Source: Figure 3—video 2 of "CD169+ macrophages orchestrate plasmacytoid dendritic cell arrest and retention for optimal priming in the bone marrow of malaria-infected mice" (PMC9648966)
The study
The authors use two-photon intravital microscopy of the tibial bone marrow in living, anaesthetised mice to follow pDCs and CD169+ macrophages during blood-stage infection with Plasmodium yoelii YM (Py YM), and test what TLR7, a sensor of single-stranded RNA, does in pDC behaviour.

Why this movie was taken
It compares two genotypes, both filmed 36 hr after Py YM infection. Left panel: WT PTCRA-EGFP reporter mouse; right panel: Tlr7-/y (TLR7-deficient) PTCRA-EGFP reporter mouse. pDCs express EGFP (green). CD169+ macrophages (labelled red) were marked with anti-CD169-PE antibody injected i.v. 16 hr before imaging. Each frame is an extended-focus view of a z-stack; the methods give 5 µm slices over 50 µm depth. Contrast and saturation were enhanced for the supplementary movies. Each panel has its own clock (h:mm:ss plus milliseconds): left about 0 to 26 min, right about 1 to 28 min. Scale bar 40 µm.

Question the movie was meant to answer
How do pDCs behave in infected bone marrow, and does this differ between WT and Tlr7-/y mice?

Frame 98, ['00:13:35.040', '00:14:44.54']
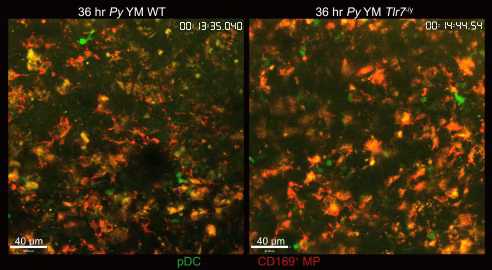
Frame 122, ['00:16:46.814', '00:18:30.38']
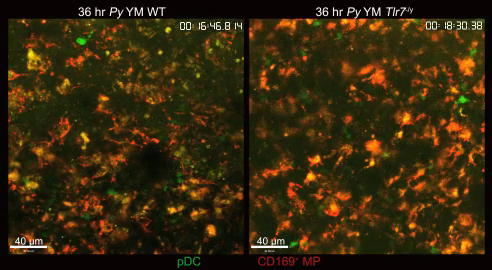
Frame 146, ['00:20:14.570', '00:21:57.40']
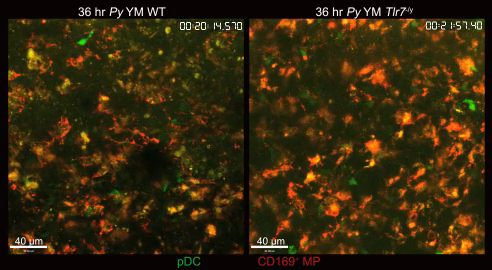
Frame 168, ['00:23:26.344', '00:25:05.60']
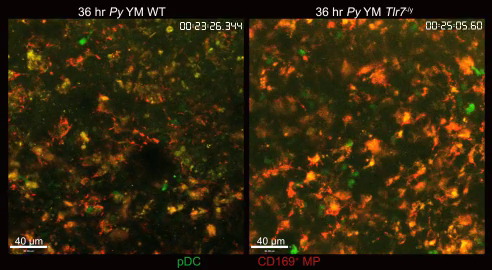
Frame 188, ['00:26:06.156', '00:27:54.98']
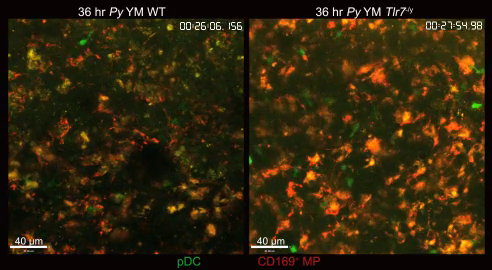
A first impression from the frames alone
A thin, doubly bright, shape-changing body appears beside the bright edge pDC, touches or overlaps it, then becomes a few specks. Seen: small doubly bright specks are visible near this pDC at about frames 107-113. By 118-123 they are a sharp curved filament, by 129-134 a wavy strand, and around 139 the object lies against or across the pDC. Afterwards it is short again, and it ends as several specks near the cell (177-188). Macrophage bodies around it stay in place, so it is not simple tissue drift. The earlier notes do not describe it. Inference: it could be a mobile CD169-PE-bearing macrophage fragment or process tip, a small autofluorescent migrating cell such as a granulocyte, or macrophage material carried by another cell. If it is macrophage membrane, pDC-macrophage exchange could include transfer of fragments as well as body-to-body contact. One object in a projection cannot separate these.

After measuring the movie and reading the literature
Speckled crawling object briefly meets a pDC
In one movie of infected marrow from a TLR7-deficient mouse, a single cluster of bright specks enters from the field edge, moves at about 8 µm per minute to a pDC, overlaps it for about half a minute in projection and leaves, perhaps because the specks sit inside another crawling white blood cell that is not itself visible.

What this object is cannot be settled from the movie: raw channels, depth and a lineage label are missing, and there is one object in one panel.

The object itself is real. Two or three orange specks appear at the right edge of the field around frames 92-96, earlier than the first reader reported, and move inward (linked by eye). They gather into one body by about frame 110, and a tracker follows it in 33 of 34 unique images to frame 182. On the approach 8 of 12 steps are 7-9 µm/min; later movement is irregular and confined. Macrophages just below shift by one pixel or less, so tissue drift does not carry it.

Some details need correction. Most adjacent frames are duplicates, and the striking curved filament is a single time point, frame 122, with compact shapes before and after. It touches or overlaps the bright pDC, in projection, at only two time points, frames 136 and 138, then withdraws. By eye nothing yellow remains in the pDC; this was not measured. It did not become specks only at the end: it arrived as specks, closed up, and opened again.

Vesicles or granules inside an otherwise invisible crawling cell would look like this. That is inference, and averaging on the object recovered no cell body. A piece breaking off a neighbouring macrophage is less likely, since the object enters from outside the field. It is greener than 93% of static compact patches, but its greenest values come beside pDCs and the video is enhanced, so colour is only a hint.

The paper offers an ordinary source. Fig 1-figure supplement 1C shows that anti-CD169-PE given in vivo weakly labels 14.4% of marrow cells, 34% of these Ly6G+ CD11b+ and 42% Ly6G- CD11b+, against 0.43% strongly labelled cells, mostly macrophages. Against this, the object is as bright as macrophages. The group's 2016 paper also noted more PE+ debris in infected marrow, so a leukocyte carrying debris remains possible.

One loosely similar but slower body was seen in the infected WT panel of Figure 2 video 1, in 1 of 4 movies opened. Conditions cannot be compared on these numbers.

In lymph nodes, CD169+ blebs are found on lymphocytes and dendritic cells in suspension, but two-photon imaging did not show lymphocytes acquiring them. A live carrier of macrophage fragments would matter; this object does not show one. The practical point is modest: a moving body bright in the CD169-PE channel need not be a macrophage.

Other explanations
(1) Macrophage debris or fragment with PE, inside or on a motile cell: about 25%. For: the 2016 paper from the group reports more PE+ debris in infected marrow; several specks travel together; brightness like macrophages. Against: greener than most macrophages; no donor in view. It shares the unseen motile carrier with the best explanation, and this movie cannot separate the two. (2) Macrophage process tip or a small motile CD169+ macrophage: about 9%. For: brightness. Against: no link to a macrophage body seen, entry from the edge, and population macrophage MSD near flat, though a population mean does not exclude a rare mobile cell. (3) Free debris moved by unseen cells: about 8%. For: no cell body seen. Against: sustained 7-9 µm/min path while neighbours move 1 px or less. (4) Macrophage membrane handed to the pDC: about 3%. Against: the object leaves at frame 140 and no yellow spot is seen to stay in the pDC; this was judged by eye, not measured. (5) Specks inside the dim pDC below the bright one: low. That green patch was there at frames 94-112 before the object and stays behind at 134-138 (by eye). The frame-122 arc could also be motion during the z-stack.

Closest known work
PMC3365896 (opened in passages) is nearest: lymph-node CD169+ macrophage blebs on lymphocytes and CD11c-high dendritic cells in suspensions. The authors did NOT see migrating lymphocytes acquire CD169 in two-photon imaging with CD169-PE and favour acquisition during preparation. Differs in organ, cell types, no infection. PMC5085251 (opened in passages): same group, tissue, infection and label; more PE+ debris in infected marrow; mobile debris not described in passages read. PMC9648966 (source, opened in passages and figures): PE on CD11b+ cells by flow only. PMC5611421 (opened in passages): cites CD169 concentrated at contacts of marrow macrophages with immature granulocytes and eosinophils. PMC3625565 and PMC6513871 (moving marrow granulocytes; crawling eosinophils) were search hits only, not opened. Left as new: one filmed doubly bright object moving like a cell in infected marrow; its identity is untested.

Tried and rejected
Drift: local macrophages move at most 1 px in y. Noise: the same detector finds no mover in the main WT panel and only this object in the Tlr7-/y panel. Duplicate frames were removed before tracking, which reduces the filament to one time point. Excess over the whole-movie median was rejected as a mover test because early drift inflates it (31 spots falling to 0 in the first third); a rolling median replaced it. A co-moving cell body was looked for and not found, which counts against the favoured reading, although no visible unlabelled cell was available as a positive control. The chimera count of 50 was rejected as unreliable. Genotype or infection difference: not claimed, one or two panels per condition. Not done: measuring whether yellow signal remains in the pDC; contact in other movies.

